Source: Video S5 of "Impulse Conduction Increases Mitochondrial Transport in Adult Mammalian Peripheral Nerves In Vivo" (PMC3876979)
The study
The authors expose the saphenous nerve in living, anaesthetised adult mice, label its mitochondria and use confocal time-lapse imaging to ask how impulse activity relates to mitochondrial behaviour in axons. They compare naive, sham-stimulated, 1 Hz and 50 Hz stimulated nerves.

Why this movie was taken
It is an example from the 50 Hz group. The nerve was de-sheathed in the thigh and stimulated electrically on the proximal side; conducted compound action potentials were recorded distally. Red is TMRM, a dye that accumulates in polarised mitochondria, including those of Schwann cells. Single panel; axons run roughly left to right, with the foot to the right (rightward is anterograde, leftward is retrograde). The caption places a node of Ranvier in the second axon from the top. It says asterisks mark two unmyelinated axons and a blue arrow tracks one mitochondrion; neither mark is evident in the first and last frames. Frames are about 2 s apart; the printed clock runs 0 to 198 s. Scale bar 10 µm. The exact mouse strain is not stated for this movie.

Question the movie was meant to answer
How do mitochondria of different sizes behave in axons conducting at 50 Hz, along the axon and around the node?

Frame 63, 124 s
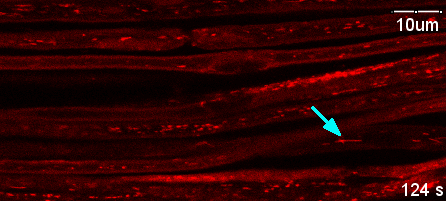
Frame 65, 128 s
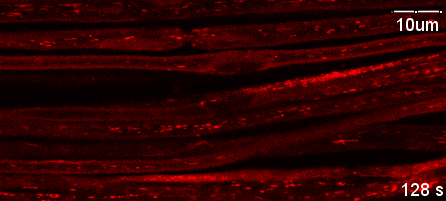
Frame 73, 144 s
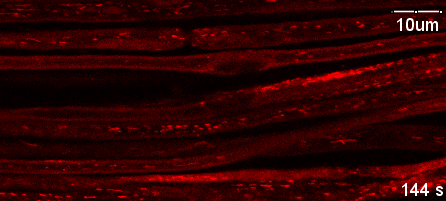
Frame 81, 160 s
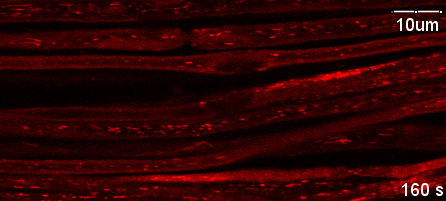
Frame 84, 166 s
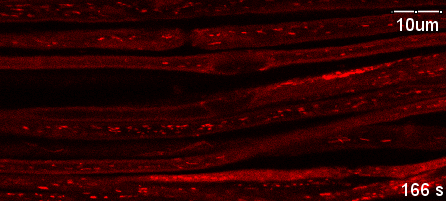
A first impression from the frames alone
A fast 5 µm retrograde mitochondrion stops for about 70 s where it overlaps a docked, oblique one, and rocks in place while smaller ones pass. Seen: after running at about 1-2 µm/s from 106 s, the large mitochondrion slows on reaching the kinked one and stays across it to the end. It keeps its TMRM signal. Both its ends swing about 1.5 µm and return at 166-180 s. Traffic passes footward, and retrograde runs continue nearby. Inference: motors still pull on an organelle held near one point, so this looks like capture rather than motor failure. An oblique docked mitochondrion could act as a size-selective trap for long cargo, or the contact could be a tether or a prelude to fusion.

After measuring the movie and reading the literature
Long mitochondrion parks across a stationary one
In one nerve fibre of a nerve stimulated at 50 Hz, one 5-micrometre mitochondrion moving towards the cell body slowed, stayed for over a minute where it overlaps a stationary one in the image, and slid back and forth by about a micrometre while small mitochondria went by.

What could not be shown comes first. Contact, tether and fusion are untestable in one TMRM plane. The question that matters most, whether stops favour docked mitochondria, I tried by automatic tracking in six movies: 4 of 6 stops and 2 of 13 running samples lay at occupied sites. That leans towards capture, but the search missed both stops I can see by eye and is biased the same way, so it settles nothing.

The event itself is real, once. In a thin fibre at the lower right of Video S5, a mitochondrion about 5 µm long runs towards the cell body at roughly 1-1.4 µm/s from 106 s, slows from about 116 s, and by 126 s lies across a small oblique, immobile one, where it remains to 198 s. The field and the oblique mark are still, yet both ends of the long body swing about 1.0 and 1.4 µm between 170-176 s and 178-182 s. Short mitochondria continue footward.

Three details narrow the reading. The oblique mitochondrion was there from the first frame and only came into focus. The long one seems to brake before full overlap, then goes 2 µm or more beyond the mark and slides across it, which excludes a rigid point attachment but not a loose one. And 2 of 3 short footward mitochondria followed also crawl there, at 0.2-0.3 µm/s; the third crosses quickly. Either a slow stretch of fibre or the docked mitochondrion itself could do this.

The controls speak against length selection without excluding it. In Video S1 the marked long mitochondrion passes 2 of 2 stationary ones, then stalls for at least 12 s where none in focus crosses it. So 1 of 3 long encounters has a stop. A short one also lingers about 10 s beside another stationary mitochondrion in the same S5 fibre. Apparent shortening from 26 to 21 px goes with focus change and stays open.

The paper shows this mitochondrion as an example of long movers at 50 Hz; the passages and figures seen do not treat the stop. The kind of event is published: in zebrafish axons, movers spend more time stationary where a resting mitochondrion lies on the track, and also pause at free sites. What is left as new is one long, sliding example in an adult mouse nerve.

I confirm the observation, leave capture undecided at about 30%, and its length-selective form at 8%.

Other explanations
A. Capture or steric hindrance by the docked mitochondrion (any size): about 30%, of which the length-selective form is about 8%. For: co-location, stop of 72 s or more, a check leaning (weak), the published rise in pausing at stationary mitochondria. Against: overshoot and sliding of 1-1.4 µm rule out a rigid point-to-point tether, though not a loose one; the S1 long mover passes 2 of 2. Against the length-selective form: short ones slow there too, and a short one of about 10 px stays f59-64 (about 10 s) beside another stationary mitochondrion at x about 428-440; only one long mover reached the site.
B. Chance overlap at different depth, or a mark in a Schwann cell: about 13%. For: oblique to the axon, immobile, single plane; Figure S3 shows TMRM also labels Schwann-cell mitochondria. Against: both are sharp in the same frames.
C. Fusion, kiss-and-run or fission: about 5%. For: shortening after f78. Against: focus or tilt explains it too; TMRM cannot show content mixing.
D. Motor failure or depolarisation: about 2%. It keeps TMRM and still moves.
E. Drift or display artefact: excluded.

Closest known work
Nearest: PMC6579510 (Wehnekamp 2019, opened), zebrafish sensory axons in vivo, 16 trajectories in nine fish: time in the stationary state rises where a stationary mitochondrion occupies the track (retrograde 40% to 58%, anterograde 34% to 58%), with further pause foci on free segments. Same: movers pausing at stationary ones in vivo. Left as new here: one example in an adult mouse nerve, an unusually long body, and its to-and-fro sliding across the stationary one.
PMC6160719 (Sajic 2018, opened; shares authors): damaged immobile mitochondria plug small myelinated axons. Differs: depolarised debris.
PMC4705540 (opened): stationary and moving axonal mitochondria fuse and divide in Drosophila (27 of 35 events). Differs: fusion measured.
PMC6823667 (opened): review; stalled cargo impedes moving cargo.
PMC13131547 (opened): model preprint; elongated rigid mitochondria jam less, against a length trap.

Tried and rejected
Drift and display artefact rejected. Late arrival of the docked mitochondrion rejected: faintly present from frame 1. Fission looked at, undecided. First end-finding threshold lost the body at f57-58; redone. Automatic test of stops at occupied against free sites in six movies: 4 of 6 stops and 2 of 13 running samples occupied; missed both known long stops, so it is not used.

